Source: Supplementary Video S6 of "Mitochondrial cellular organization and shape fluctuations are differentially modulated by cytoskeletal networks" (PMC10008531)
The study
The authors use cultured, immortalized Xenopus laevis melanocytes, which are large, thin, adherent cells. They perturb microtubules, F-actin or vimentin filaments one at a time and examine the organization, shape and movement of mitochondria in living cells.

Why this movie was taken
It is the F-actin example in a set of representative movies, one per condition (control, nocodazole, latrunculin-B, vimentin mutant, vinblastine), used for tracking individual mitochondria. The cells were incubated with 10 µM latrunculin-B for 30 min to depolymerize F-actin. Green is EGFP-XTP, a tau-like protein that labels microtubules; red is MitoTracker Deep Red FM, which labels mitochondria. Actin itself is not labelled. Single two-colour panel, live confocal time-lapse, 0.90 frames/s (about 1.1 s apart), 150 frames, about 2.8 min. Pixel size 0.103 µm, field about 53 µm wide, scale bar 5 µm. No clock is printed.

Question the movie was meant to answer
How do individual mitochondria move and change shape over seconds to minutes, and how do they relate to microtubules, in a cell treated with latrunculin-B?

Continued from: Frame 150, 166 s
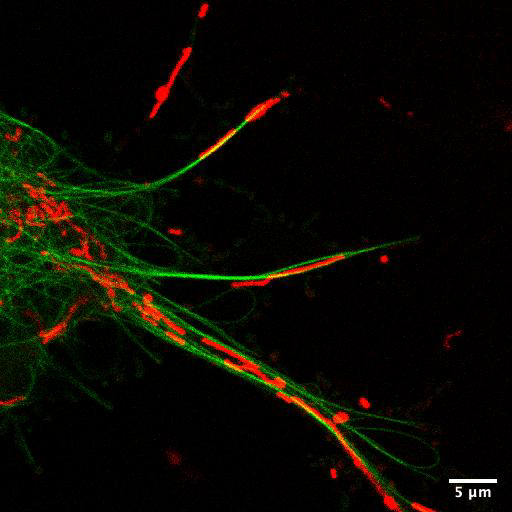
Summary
In this latrunculin-B-treated melanocyte, mitochondria still move individually along XTP-labelled microtubule bundles, probably pulled by opposing motors. The main bundles held their course throughout, so the arms did not slide as wholes. In the thick arm, neighbours moved in opposite directions within 10 s. One mitochondrion left the stack inward at 50–60 s, a short one slid past its neighbours toward the cell body at 102–122 s, and others turned outward at 71–80 s and 124–140 s. The middle arm's mitochondrion ended about 3 µm nearer the cell body at almost unchanged length, in steps separated by pauses and slips.

Shape changed with movement. The upper arm's mitochondrion lengthened (10–32 s), recoiled (by 40 s), then appeared as two parts from about 65 s. Those parts rejoined in one continuous profile only briefly, at 91–92 s, and otherwise moved largely independently, so fission, or separation of overlapping organelles, is likely but unproven. In the outlying mitochondrion, the gap near its cell-facing end closed at about 13 s and never reopened, which suits fusion or lasting attachment. A piece near its far end separated at about 31 s, touched again at about 86–96 s and left again. In the thick arm, most joined profiles later came apart, which favours contact or overlap there. The cell-body clump rearranged but stayed in place.

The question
The movie answers this partly. Mitochondria lie stretched along microtubule bundles, and most move both ways for about 1–4 µm at a time, with stalls and reversals. The fastest run was a small mitochondrion's 4–5 µm in about 3 s (69–72 s). They stretch when their ends move unequally (10–32 s, 43–49 s) and shorten when an end recoils or a trailing end catches up (40 s, 140–151 s). The frames at 10, 32, 40 and 110 s show the short form, stretching, recoil and separation in the upper arm; 0 and 166 s show the middle arm's net shift.

Motors, microtubule polarity and vimentin are unlabelled, so mechanism is inferred. Actin loss is not shown. The study's control example is a broader cell with a more spread microtubule network, so comparing two single cells cannot attribute any behaviour here to the drug.

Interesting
1. The looped microtubule in the splay extends nearly 4 µm outward in steps by about 110 s, then stops. Growth against a barrier or motor-driven sliding could push it, with less cortical resistance. The extension is clear; its cause is not. Photobleached marks on the microtubule, or EB1 imaging, would separate sliding from growth.

2. The outlying mitochondrion's swelling moves about 2.5 µm inward at 102–110 s while its ends stay almost fixed, then becomes compact by 166 s. Matrix or membrane may flow within a tethered tubule. I am only moderately sure, since the swelling began as a round body beside the tubule and a second mitochondrion sliding along it would look similar. Photoactivating a matrix protein in the swelling, with super-resolution imaging, would test this, and would also show whether contents cross the junction that closed at 13 s.

3. A short MitoTracker-labelled body between the upper and middle arms, with no evident XTP beside it, barely moves all movie. It may be a mitochondrion lacking a microtubule track, or one left in membrane shed as the margin retracted. The stillness is clear; its identity is uncertain. A membrane label and tubulin staining would decide, and drug washout could show whether movement returns.

